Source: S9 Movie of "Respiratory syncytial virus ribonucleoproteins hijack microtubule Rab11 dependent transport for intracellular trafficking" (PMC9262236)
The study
The authors made a recombinant RSV that expresses a GFP-tagged nucleoprotein (GFP-N) beside the normal one, so that viral ribonucleoproteins (RNPs) can be filmed in living infected cells, and asked how RNPs travel in the cytoplasm.

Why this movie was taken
It is the drug-treated counterpart of a two-colour movie of untreated cells. A549 human lung epithelial cells transiently expressing mCherry-Rab11a (recycling endosome marker, red) were infected with RSV-GFP-N for 18-20 h, then treated for 10 min with 20 µM nocodazole, which depolymerises microtubules. GFP-N labels RNPs and also larger viral inclusion bodies; the caption calls it green, but in the frames the second channel looks white/grey. Single panel, spinning-disk confocal, one frame every 0.07 s; printed clock 0.00 to 27.93 s. Scale bar 5 µm. Arrowheads mark RNPs chosen by the authors for following relative to Rab11a.

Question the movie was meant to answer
How do the marked RNP spots and the Rab11a signal behave over time in a nocodazole-treated cell?

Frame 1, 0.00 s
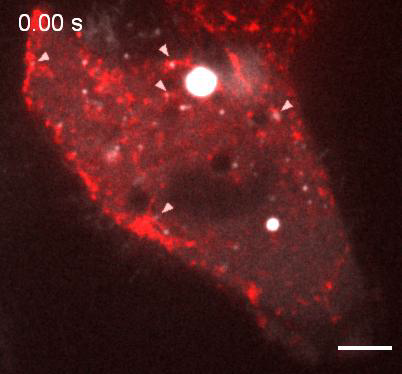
This lung epithelial cell is well into RSV infection. GFP-N fills two round inclusion bodies, roughly 3 and 1 µm across, whose smooth spherical shape fits the liquid-like condensates known from other work as sites of viral RNA synthesis. The much smaller GFP-N spots scattered through the cytoplasm are probably RNPs, viral genomes coated with nucleoprotein, which must reach the plasma membrane to be built into new virions. RNPs are too large to cross crowded cytoplasm efficiently by diffusion, so a vesicle carrier is an attractive idea. Rab11a recycling endosomes are candidates because they normally travel on microtubules by kinesin and dynein, with myosin V adding shorter actin-based movement. Nocodazole removes the microtubules, testing whether RNPs and Rab11a still travel, and whether they stay associated without tracks.

At the start, Rab11a marks puncta and short tubules across the cytoplasm, with dense patches along the cell margin, while the dark central area is probably the nucleus. Several marked RNPs overlap or touch Rab11a, whereas other GFP-N spots have little Rab11a beside them. Contact in one frame could be chance in such crowded regions; attachment would need shared behaviour over time. Microtubules are unlabelled, so their loss is inferred from the treatment, and motion cannot yet be judged.

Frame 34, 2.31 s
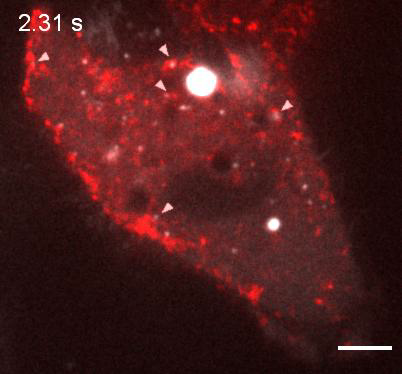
The marked RNPs are not travelling. Over 2.3 s each stays within a few tenths of a micrometre of its starting place and remains beside its Rab11a signal, including the pair next to the large inclusion body. Microtubule motors carry vesicles at roughly 1 µm/s in other cells, so a run should already have covered micrometres. The stillness fits loss of tracks, though cargo also pauses in untreated cells. Staying together supports attachment only weakly, because two separate objects that are both stuck would look the same.

Unmarked RNPs near the nucleus and near the margin opposite the dense Rab11a patch also hold position; one below the nucleus drifts by less than half a micrometre, as a confined particle might.

Rab11a membranes are not frozen. A tubule extending from the dense patch bends and pushes its tip about 1 µm along the margin in 2 s, rounding up as it goes, while small puncta toward the narrow end of the cell rearrange. At roughly 0.5 µm/s this could be myosin V pulling along actin, a few surviving microtubules or membrane flexibility. The inclusion bodies remain round and in place.

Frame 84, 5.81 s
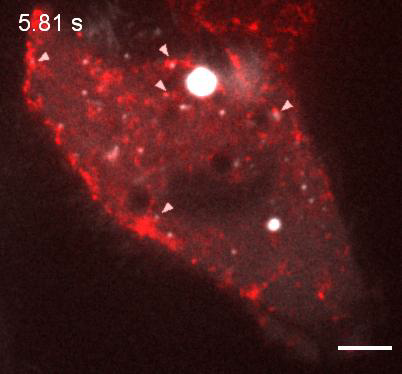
The marked RNPs remain trapped near their starting points, now for almost 6 s. They only jiggle by a few tenths of a micrometre, and each keeps its neighbouring Rab11a signal even where that signal changes shape, as beside the RNP near the right-hand margin. A pause is becoming a less likely explanation, because unmarked RNPs across the cell are confined too; the one below the nucleus has drifted only about 0.5 µm from its start, slightly away from the nucleus.

Rab11a membranes still remodel locally. The rounded tubule tip at the margin edges a little farther, then breaks up or leaves the focal plane by about 3.6 s. Later, a thin tubule appears from the marginal patch nearer the narrow end. It is hazy at 4.6 s and clear for about 3 µm by 5.2 s, which suggests that a tubule already present swung into focus. Its far end then lengthens further, to about 4 µm by 5.8 s, so it is probably also extending. Tubule extension normally needs pulling by a motor or by actin, so some force still acts on these membranes. The tubule carries no obvious RNP, so this Rab11a membrane movement does not amount to RNP delivery.

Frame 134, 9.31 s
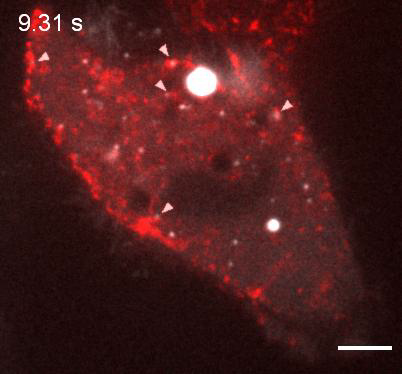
The marked RNPs are still caged at 9.3 s, each shifting by only a few tenths of a micrometre and keeping its Rab11a partner. Such prolonged confinement favours a real loss of tracks over chance pauses.

One unmarked RNP now breaks the pattern. The spot below the nucleus reverses its earlier drift and creeps about 1 µm toward the nucleus, mostly after 7 s. Averaging about 0.3 µm/s, it is slow for a microtubule run, and no obvious Rab11a accompanies it. Slow diffusion, cytoplasmic flow or actin-based drift could produce this. The neighbouring small inclusion body barely moves, which argues against bulk flow carrying this whole region. A second unmarked RNP, near the lower margin, sharpens between about 6 and 8 s, probably by rising into the focal plane.

The Rab11a tubule near the narrow end is more active than the RNPs. Its far end reaches about 5 µm from the patch by 6.7 s, and between 7.5 and 9.0 s a thicker segment slides outward along it for almost 2 µm, at about 1.2 µm/s. That speed is motor-like, so a surviving microtubule or an actin-based pull is possible, although membrane flowing along the tubule could look similar. By 9.3 s the tubule is faint but still traceable, and it carries no clear RNP.

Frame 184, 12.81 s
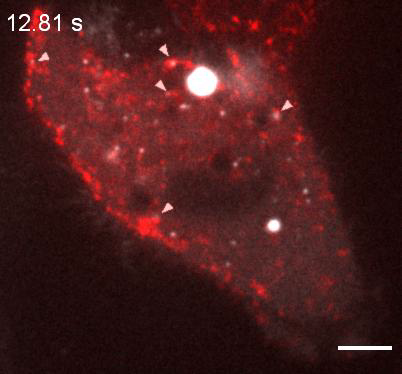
The marked RNPs still go nowhere after almost 13 s, while Rab11a membrane around them keeps changing shape. Each stays within a few tenths of a micrometre of its previous position. Next to the large inclusion body, the lower marked RNP has dimmed but remains a distinct GFP-N spot beside its Rab11a, and the upper one sits in the middle of its Rab11a signal.

The RNP that crept toward the nucleus now jitters over about half a micrometre without further progress. A burst followed by confinement fits a particle moving between cages in crowded cytoplasm better than sustained motor transport. Of the pair near the opposite margin, one moves about 0.4 µm toward the other, again a short shift.

The Rab11a tubule near the narrow end gathers into a punctum partway along its length by about 10 s, shows a curved shaft again from about 10.4 to 11.3 s, then becomes a faint band that is hard to trace by 12.3 s. A punctum remains near the former tip, so fission is possible, though the shaft may simply have left focus. Either way, this local remodelling carries no visible RNP.

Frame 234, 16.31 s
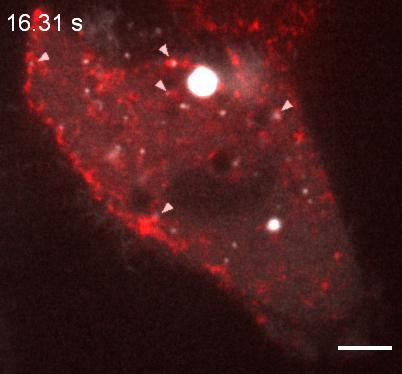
After nocodazole, Rab11a membranes stay locally active but carry no RNP over a distance. The marked RNPs all stay within a few tenths of a micrometre of their previous places and beside Rab11a, including the dim lower one next to the large inclusion body.

An unmarked RNP near the lower margin shows why contact alone is not carriage. Rab11a puncta gather beneath it, one element stretches up to touch it at about 15 s, and by 16.31 s the membrane is a bar roughly 0.8 µm away. The RNP itself shifts by only about 0.4 µm, so this looks like a passing encounter. Another unmarked RNP, between the large inclusion body and the nucleus, slides about 0.7 µm in roughly 2 s and then stops, a short excursion that fits a hop into a neighbouring pocket of cytoplasm.

The RNP pair near the opposite margin fluctuates between about 0.9 and 1.2 µm apart, so the earlier approach was probably confined jitter.

Toward the narrow end, Rab11a puncta appear, hold for a second or two, and one disappears without a visible run, while the marginal cluster that gave rise to the tubule loses about 40% of its signal between 13 and 16.3 s, more than bleaching explains. Movement through focus fits both, though dispersal could also dim the cluster.

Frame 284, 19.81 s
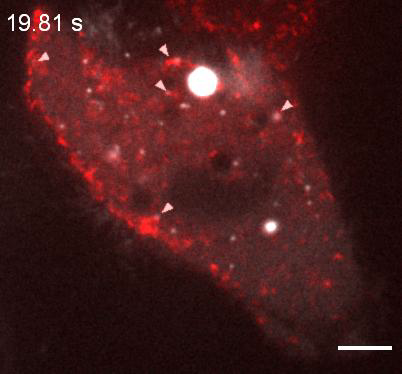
Without microtubules, RNPs still make only short moves. The marked RNP near the right-hand margin stays put with its Rab11a. Beside the large inclusion body, Rab11a spreads into a short arc, and the upper marked RNP slides about 0.5 µm between roughly 17 and 19.8 s, from the middle of the Rab11a signal to its edge. They stay in contact, but the RNP has moved relative to the membrane, so the two are not one rigid unit. The lower one stays in place.

The unmarked RNP at the lower margin moves about 0.8 µm toward the narrow end, roughly half of it between 18.62 and 19.25 s, and leaves most of its Rab11a neighbours behind. The RNP below the nucleus makes its quickest step yet, about 0.8 µm in one second from 17.8 s, toward the nucleus. The small inclusion body, nearly still until now, shifts about 0.3 µm in another direction from 17 to 18.6 s. Shared timing with differing directions fits local diffusion or actin-driven stirring better than whole-cell drift.

One event could be carriage. Beyond the small inclusion body, a Rab11a punctum moves about 1 µm from 18.2 to 19.2 s, and a faint GFP-N spot shifts some 0.6 µm the same way, lagging behind it. The GFP-N is barely above background, so joint transport is only suggested.

The RNP pair near the opposite margin widens to about 1.4 µm, back to its starting distance.

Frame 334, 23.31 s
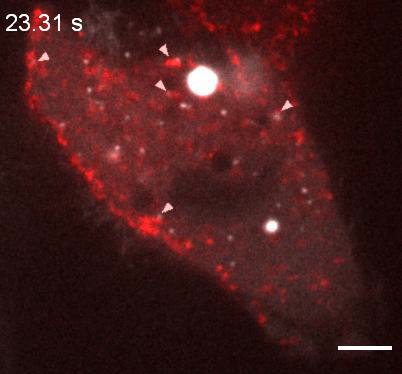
RNPs remain trapped after 23 s without microtubules, and the two that had made the longest excursions are now caged again. The one below the nucleus and the one at the lower margin each shift by only about 0.2 to 0.3 µm. Short moves separated by stalls fit hopping between pockets of crowded cytoplasm, although brief actin-driven nudges remain possible. The pair near the opposite margin closes from about 1.4 to 1.2 µm, so its widening was not the start of a run.

The marked RNP near the right-hand margin stays put over a Rab11a signal that is weaker than at the start; bleaching, loss of focus or rearrangement of the membrane could explain this, so it does not establish detachment. Beside the large inclusion body, the Rab11a arc gathers into a compact bar without leaving, and the upper marked RNP rests at the end of that bar nearer the inclusion body, about half a micrometre from its centre. It neither returns to the middle nor separates, which fits lasting contact, though both may simply be held in place.

Near the lower marginal patch, a Rab11a punctum becomes distinct by about 22.1 s and then holds still with no clear RNP on it. Rab11a membranes thus still remodel or change focus locally, without carrying RNPs across the cell.

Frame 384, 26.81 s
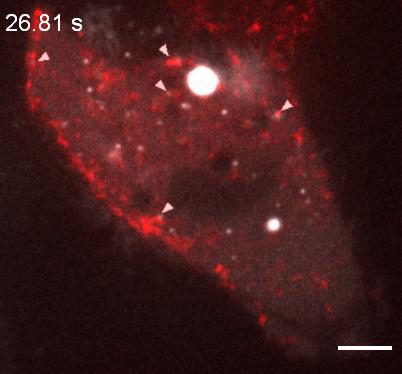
The long-range block persists, but two unmarked RNPs show that the cytoplasm is not simply a set of independent cages. The RNP below the nucleus creeps another 0.6 µm toward it in two short steps, by 24.50 and 26.25 s. During the second, the RNP near the lower margin also begins moving inward, covering about 0.5 µm by 26.81 s. Their partly shared timing and direction raise the possibility of local actin-driven stirring, so my independent-hopping explanation now looks less complete. The small inclusion body shifts only about 0.2 µm, and the RNP pair near the opposite margin hardly moves, so the whole cell is not drifting.

Rab11a brightens again beside the marked RNP near the right-hand margin, so its earlier weakening was not lasting separation. The Rab11a punctum near the lower marginal patch fades by 24.50 s without a visible run, consistent with dispersal or loss of focus. Neither moving RNP has an obvious Rab11a carrier.

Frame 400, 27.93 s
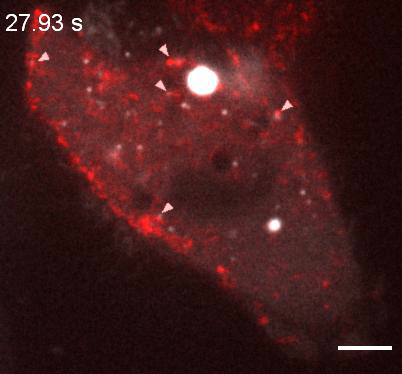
The RNPs end the movie as they began, confined and without a clear long-range run. Over almost 28 s without microtubules, the marked RNPs near the right-hand margin, beside the dense marginal patch and in the Rab11a band along the margin all stay within about 0.4 µm of their starting places and next to Rab11a. Beside the large inclusion body the lower one has also stayed. The upper one, now dim, sits about 0.6 µm from where it started, at the end of its Rab11a bar.

The RNP below the nucleus turns dim and diffuse by about 27.2 s and stays faint. A rapid blur like this fits movement out of the focal plane better than disassembly, so its path probably has a vertical part that one plane cannot measure. The lower-margin RNP stalls within about 0.2 µm, so the shared inward movement was brief, which weakens the case for sustained stirring.

Overall, the movie is consistent with long-range RNP travel needing microtubules, and it shows persistent proximity to Rab11a. Stationary neighbours alone cannot prove attachment; that needs the co-movement test in untreated cells.

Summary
RSV replicates its genome inside inclusion bodies. The resulting RNPs must then reach the plasma membrane, and Rab11a recycling endosomes moving on microtubules are candidate carriers. Nocodazole should remove those tracks, although microtubules are not visible here. Throughout 0–27.93 s four of the five marked RNPs stay within about 0.4 µm of their starting places; the fifth, above the other at the large inclusion body, slides about 0.5 µm to the edge of its Rab11a signal between 17 and 19.8 s. The inclusion bodies remain round and nearly in place. Rab11a membranes stay active: a tubule near the narrow end becomes clear by 5.2 s and reaches about 5 µm by 6.7 s, a thicker segment moves out along it at about 1.2 µm/s (7.5–9.0 s), and its shaft is hard to trace by 12.3 s. No clear RNP rides on it. At about 15 s Rab11a touches an unmarked RNP, then separates from it. Unmarked RNPs creep in steps of up to about 1 µm between stalls, probably by confined diffusion or actin-driven nudges. One blurs by about 27.2 s, probably leaving focus.

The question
The marked RNPs stay confined and remain beside Rab11a, which changes shape locally without carrying them away. The movie answers the behaviour question mostly clearly. Compare 0.00, 5.81, 16.31 and 27.93 s for the RNPs near the right-hand margin and beside the dense marginal patch, and 16.31 with 19.81 s for the upper one at the large inclusion body. In the untreated companion movie, an arrowed RNP travels about 3 µm with Rab11a in about 2 s (16.5–18.6 s); no RNP does that here. Other work also found that nocodazole largely abolishes long-distance Rab11A movement in A549 cells (PMC6946661). This supports microtubule loss as the cause, although it rests on one cell per condition. Whether RNPs are attached to Rab11a is not settled by this movie, since two stationary neighbours look alike whether linked or not; later work reports that the viral polymerase L binds active Rab11a (PMC13456277).

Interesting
1. Several unmarked RNPs move in steps without obvious Rab11a, and two move inward together briefly around 26 s. They could be hopping between pockets of cytoplasm or being pushed by actomyosin. The steps are clear, the cause uncertain. Track many RNPs in three dimensions with latrunculin or blebbistatin added, using inert particles of similar size for comparison.

2. Some Rab11a movement persists at motor-like speed: the outward-moving segment on the tubule, and a punctum that travels about 1 µm from 18.2 to 19.2 s with a faint GFP-N spot lagging behind it. Surviving microtubules, myosin V or membrane flow could drive this. I am fairly sure that the Rab11a movement is real, but have low confidence that the GFP-N spot was carried. Fast volumetric two-colour imaging with a tubulin marker and actin or myosin V inhibition would test it.

3. Faint GFP-N streaks extend outside the cell margins throughout. They may be filamentous virions, since RSV forms filaments in other work (PMC5610308), but autofluorescence or signal in cell protrusions is possible; my confidence is low. Surface staining for the viral F protein without permeabilisation, with correlative electron microscopy, would decide.

